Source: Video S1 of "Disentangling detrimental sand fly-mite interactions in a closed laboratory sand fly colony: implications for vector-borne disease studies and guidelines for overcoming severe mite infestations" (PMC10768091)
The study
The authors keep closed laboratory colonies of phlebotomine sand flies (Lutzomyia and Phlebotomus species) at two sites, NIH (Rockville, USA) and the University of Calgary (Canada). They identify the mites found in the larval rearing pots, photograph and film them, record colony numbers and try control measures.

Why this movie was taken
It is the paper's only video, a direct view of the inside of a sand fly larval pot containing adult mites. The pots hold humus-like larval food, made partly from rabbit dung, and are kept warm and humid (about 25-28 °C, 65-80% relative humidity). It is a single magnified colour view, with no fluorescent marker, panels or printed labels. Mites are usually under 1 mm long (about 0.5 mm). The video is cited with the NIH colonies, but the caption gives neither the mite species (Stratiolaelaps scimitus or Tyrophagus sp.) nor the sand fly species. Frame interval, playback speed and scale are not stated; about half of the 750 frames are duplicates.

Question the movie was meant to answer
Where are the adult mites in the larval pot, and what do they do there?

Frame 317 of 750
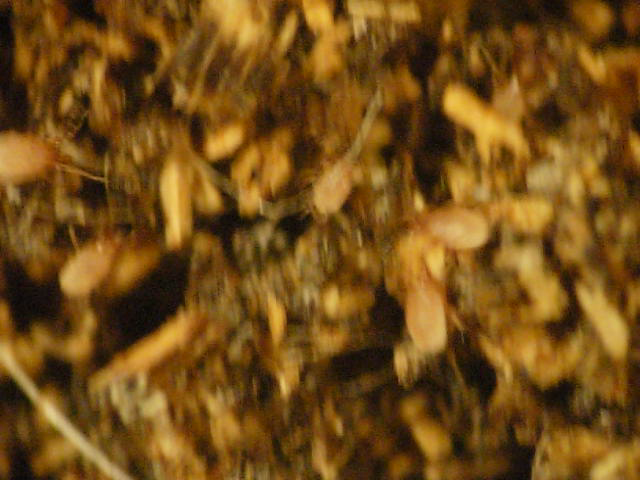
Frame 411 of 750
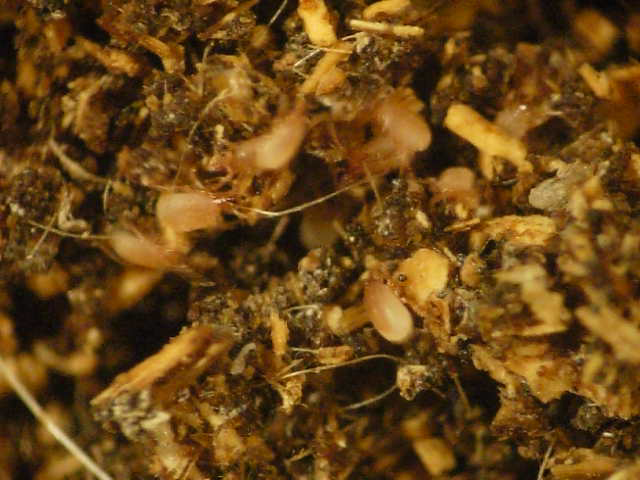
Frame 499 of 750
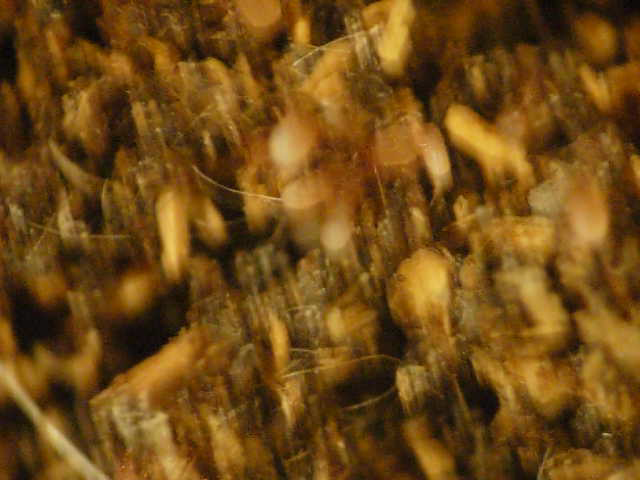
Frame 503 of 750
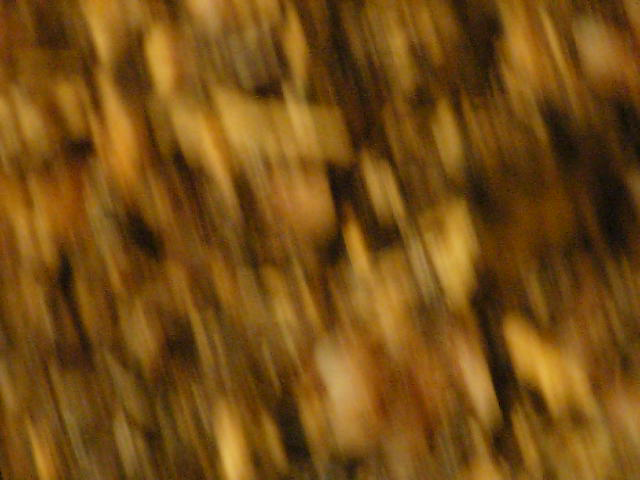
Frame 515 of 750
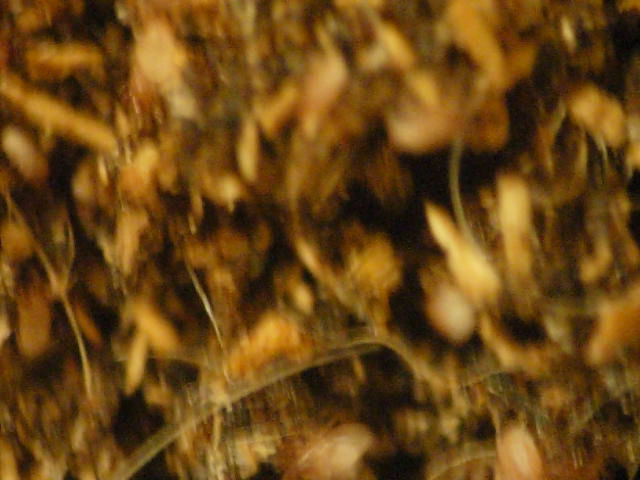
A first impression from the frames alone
About five mites form a lasting ring facing inward, with members exchanging places. Seen: plump rears point outward and front legs inward (428-492). Members shuffle while the focus stays put. One body looks nearly circular at 471, as if seen end-on with its front down into the litter, and a pale mite lies deeper at 492. Other mites cross nearby without joining. Established: group encirclement of a single prey has been reported for starved S. scimitus (PMC6286145, cited in the notes). Inference: a focus that outlasts the turnover of members suggests a point cue, such as hidden prey, food odor or a chemical from mites, rather than pairwise encounters. Chance crowding at a crossing point is not excluded.

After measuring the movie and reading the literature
Mites meet head to head; ring unproven
In one patch of litter, two mites keep their front ends close together while up to three others face in for part of the time, but with only six mites, a chance test that is borderline and no visible prey, this is best read as head-to-head contact in a crowd, and a hidden attractant remains untested.

The decisive tests, digging at the site and offering clean gaps or buried food, cannot be run on this movie, and the statistical test for a ring is borderline. What remains is one gathering of six mites.

Seen. The litter is static from 321 to 497, so the motion is the mites' own. At 411 they are scattered. By 429 one mite from the right and one from below have brought their fronts together over a dark gap, forelegs touching. These two of six keep their fronts within 25-36 px until 467, then separate somewhat. A third joins at about 447-453; from 475 to 491 it faces the right-hand mite with forelegs crossed. Two others face in for part of the time and later turn off; the sixth faces away while present. In six scored frames, 21 of 29 headings point within 45 degrees of one place. 'Ring of five' holds only momentarily.

More than chance? Random headings, pooled by mite, give p=0.02, yet only three of nine single frames pass, and a stricter front-to-back flip gives p=0.125. Close pairs also lean head-in outside the window, 19 of 40 earlier in the patch and 6 of 14 in patch 1 against one third expected, compared with 54 of 102 inside it. These groups overlap and controls are thin.

The reader argued that the focus outlasts its members. That premise fails: both founders are still there at the end. Drift is weaker evidence than I first said. The founders' midpoint spans 45 px, beyond the 28 px that marking error would allow, but its RMS wander is 16 px, so a fixed site half a body wide is not excluded. No object is seen at the focus, though small or buried food would be missed. Head-to-head meetings also occur at 331-395 about 50 px away and at 247-297 in the first patch. One mite stays at a crumb in the third patch for about 94 frames, mostly alone, so long stops need no group, though that crumb may be food.

I favour ordinary head-to-head contact in a crowd (0.60) over hidden food (0.20). Cause and function are untested, and the species is not established.

The source paper reports nothing of the kind in its text or in any of its five figures. The nearest paper opened describes S. scimitus surrounding a Varroa mite, with prey present. What is new is small: one record of such contact without visible prey.

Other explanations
1) Hidden prey or food in the gap. For: excess pooled convergence, RMS wander only 16 px, another mite deeper in the gap, known group attack in S. scimitus. Against: no object visible at 2-frame steps or in median images, contact is mite to mite. Small, translucent or buried food cannot be seen by these methods. Likelihood 0.20.
2) Distinct social, sexual or aggressive behaviour. For: crossed forelegs for about 16 frames; slender mite e along d's rear at 495-497. Against: 1 event, sex and species unknown, no mounting or injury seen, camera pans at 499. Likelihood 0.12.
3) Chemical point cue from litter or mites. For: head-in excess. Against: nothing measured, no clean-gap control. Likelihood 0.06.
4) Artefact (drift, splice, duplicates). Against: static litter, continuous motion. Likelihood 0.02; it does bar durations in seconds.

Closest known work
PMC6286145 (opened by word search): starved S. scimitus in vials; a Varroa is found by one mite and 'rapidly surrounded by others and assailed with quick jabs'; single attacks were also common. Same: several mites facing one point. Differs: prey present and seen there; here no prey, and the filmed mite species is not stated. Left as new: only a field-of-litter record of head-to-head contact without visible prey, 1 gathering of 3 to 5 mites.
Not opened, titles and abstract openings only: PMC5426552, PMC3416787, PMC3425479 (group living in the predatory plant mite Phytoseiulus persimilis) and PMC13634003 (Blattisocius mali eating S. scimitus juveniles). None of the openings describes this posture. The searches reach titles and abstracts of open papers only, so older mite literature is not excluded.

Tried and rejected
Per-frame convergence test: 6 of 9 frames not significant. Closest-fronts distance: p mostly 0.05-0.28, with 475 at 0.013. Flip test: p=0.125. Density-matched control: too few close groups outside the patch (7 pairs, 0 triples in patch 1; none in patch 3). Persistent-object search: nothing; it recovers mite bodies and the fibre, but a small translucent item would be missed. Solo dwell: one mite stays at an amber crumb from 635 to 729, alone until about 707; but the crumb may be food, so this shows only that long stops need no group, not that they need no cue. My first claim that drift rules out a fixed focus is withdrawn. Seconds not attempted.

